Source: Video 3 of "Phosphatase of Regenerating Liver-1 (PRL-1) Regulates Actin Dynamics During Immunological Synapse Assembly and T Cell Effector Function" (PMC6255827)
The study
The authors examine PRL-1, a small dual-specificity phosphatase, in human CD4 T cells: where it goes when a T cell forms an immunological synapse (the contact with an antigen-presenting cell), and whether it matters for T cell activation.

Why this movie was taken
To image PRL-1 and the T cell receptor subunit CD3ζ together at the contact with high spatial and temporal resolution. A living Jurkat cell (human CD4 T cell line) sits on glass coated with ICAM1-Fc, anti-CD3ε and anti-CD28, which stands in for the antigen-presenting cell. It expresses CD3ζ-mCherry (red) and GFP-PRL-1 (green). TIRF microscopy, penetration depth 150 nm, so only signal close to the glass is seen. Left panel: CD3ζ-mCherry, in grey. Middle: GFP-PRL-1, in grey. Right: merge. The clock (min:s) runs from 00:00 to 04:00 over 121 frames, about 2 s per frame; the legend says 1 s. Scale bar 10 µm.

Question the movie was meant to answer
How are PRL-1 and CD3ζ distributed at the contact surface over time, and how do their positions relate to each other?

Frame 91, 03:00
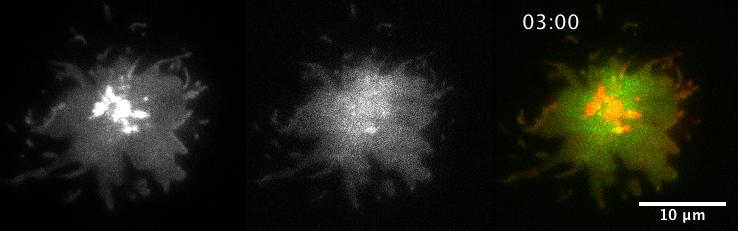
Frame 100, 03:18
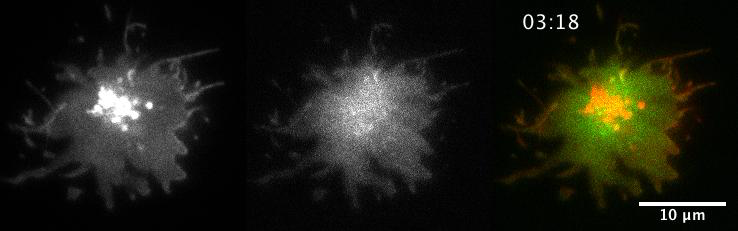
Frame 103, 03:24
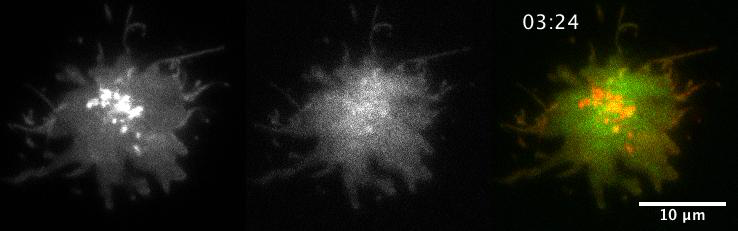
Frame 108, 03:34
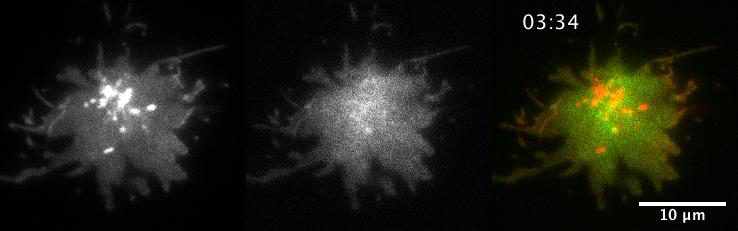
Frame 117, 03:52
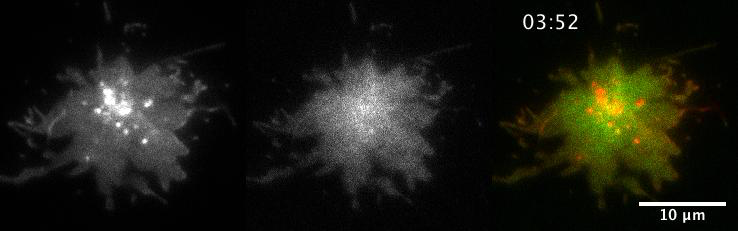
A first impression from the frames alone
PRL-1 stays with one CD3ζ compartment for about a minute while brighter CD3ζ bodies nearby lack it. Seen: a compact PRL-1 spot forms on a CD3ζ limb at 02:54, is strong at 03:00, and stays with the body as it becomes an isolated bead and drifts by about 0.5 µm. It dips and recovers, then is faint by 04:00. Brighter CD3ζ islands show no matching spot, which argues against bleed-through or general closeness to the glass. Known: PRL-1 is membrane-anchored by prenylation and has been placed in endosomes. Inference: a minority class of CD3ζ endosomes retains PRL-1, or a PRL-1 vesicle is docked stably on a CD3ζ endosome. Joint drift favours one compartment but does not prove it.

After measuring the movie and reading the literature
PRL-1 rides some T cell receptor bodies
In a T cell pressed on activating glass, a spot of the phosphatase PRL-1 stays on one receptor-containing body for about a minute while other equally bright bodies lack it, and the paper already shows PRL-1 arriving on a receptor vesicle at the same place earlier in the same movie.

The tests that would name this compartment cannot be run here: there is no endosome marker, no surface label and no GFP-alone movie at this contact. What follows is what the pixels show, mainly for one body in one cell.

T cells deliver stored T cell receptor to the synapse in endosomes. The question is whether the phosphatase PRL-1 travels on particular receptor bodies. From 02:54 to 04:00 a GFP-PRL-1 spot sits on one CD3ζ bead, with mean contrast 38.9 grey levels; the same path moved to 484 other places gives 3.2 ± 3.6 and never above 18. The green spot follows the bead through a net 0.95 µm, about twice the reader's figure. It dips, recovers and weakens by the end while CD3ζ and overall GFP hardly change.

It is not red leakage: equally bright interior CD3ζ bodies have little or no GFP. How common PRL-1 is on such bodies depends on the cell and on the counting rule. In this movie 13 of 26 interior track segments beat shifted controls, and 5 of the 13 brightest; under a stricter isolation rule it is 11 of 17. In Video 4 it is 1 of 10, and no bright, minute-long example recurs. So bodies differ, but two cells do not establish a class. The saturated central pool could not be judged.

The likeliest explanation is one compartment holding both proteins, perhaps a recycling endosome, since PRL-1 overlaps CD71 in the paper's Figure 3A. Two docked vesicles or a membrane fold remain possible, and PRL-1-negative bodies could simply be surface receptor clusters. Brightness changes of the two colours do not clearly covary, so they give no extra proof. 'Retains' is also open, because plasma membrane PRL-1 exchanges in seconds.

The central point is already in the source paper, from this movie. Figure 4B marks a CD3ζ vesicle where GFP-PRL-1 arrives at 2:08 to 2:24. At that site GFP is raised from about 02:10 to 02:44, weakly at 02:46 to 02:52, and strongly again from 02:54. The bead may be the same vesicle seen for about 110 s, but it merges with the pool between, so this is not proven. The paper's spread of vesicle correlations, 0.1 to 0.8, already implies unequal PRL-1 content, and TCRζ carriers are known to be mixed for Rab11a.

What is left as new, in the passages read, is the lifetime, the joint drift, the late loss and the count of negative bodies: a modest extension of a published observation.

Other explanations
1. Two vesicles docked together (0.12): not excluded; joint drift only shows tight coupling. 2. Membrane fold or closeness to glass (0.12 for this bead, higher near edges): bright interior bodies without GFP argue against a general effect; detrended red-green correlation is only 0.33, which neither proves one compartment nor supports common axial motion. No membrane-only control. 3. mCherry bleed-through (under 0.03): CD3ζ 69-82 bodies with GFP of 4 or less. 4. Noise or misregistration (under 0.01). 5. As cause of the difference between bodies: GFP-negative ones are surface TCR clusters and positive ones vesicles (about 0.4): untestable without surface label, and would make the contrast ordinary.

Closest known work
PMC6255827, source (opened, first 24,000 characters plus searches): PRL-1 arriving on a CD3ζ vesicle in this same movie; left as new: lifetime, joint drift, late loss, count of negative bodies. PMC7177812 (passages): GFP-PRL-3 with mCherry-CD3ζ in polarised endosomes; paralogue, confocal. PMC7793866 (passages): PRL-1 in recycling endosomes, plasma membrane pool kept by fast exchange. PMC6763463 (passages): 26.7% of TCRζ vesicles leaving central compartments contain Rab11a, so TCRζ carriers are known to be mixed; no PRL-1 seen there. PMC6616304 (passages): distinct endosomal subpopulations deliver TCR, Lck and LAT; no PRL-1 seen there.

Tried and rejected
Rejected: noise, misregistration, bleed-through, GFP bleaching. Red-green covariation as proof of one compartment failed: Spearman 0.22, p 0.30. My first claim that most isolated bodies carry PRL-1 (22 of 27) was withdrawn: 12 of those 27 lie near the edge, and interior counts depend on the isolation rule and the cell. My first statement that the spot vanished at f84-87 was corrected to weak. Beads within the saturated pool could not be tested. The opening of the paper was read at a check, before the pixel work was finished. No search hit reported single-vesicle PRL-1 lifetimes in T cells.

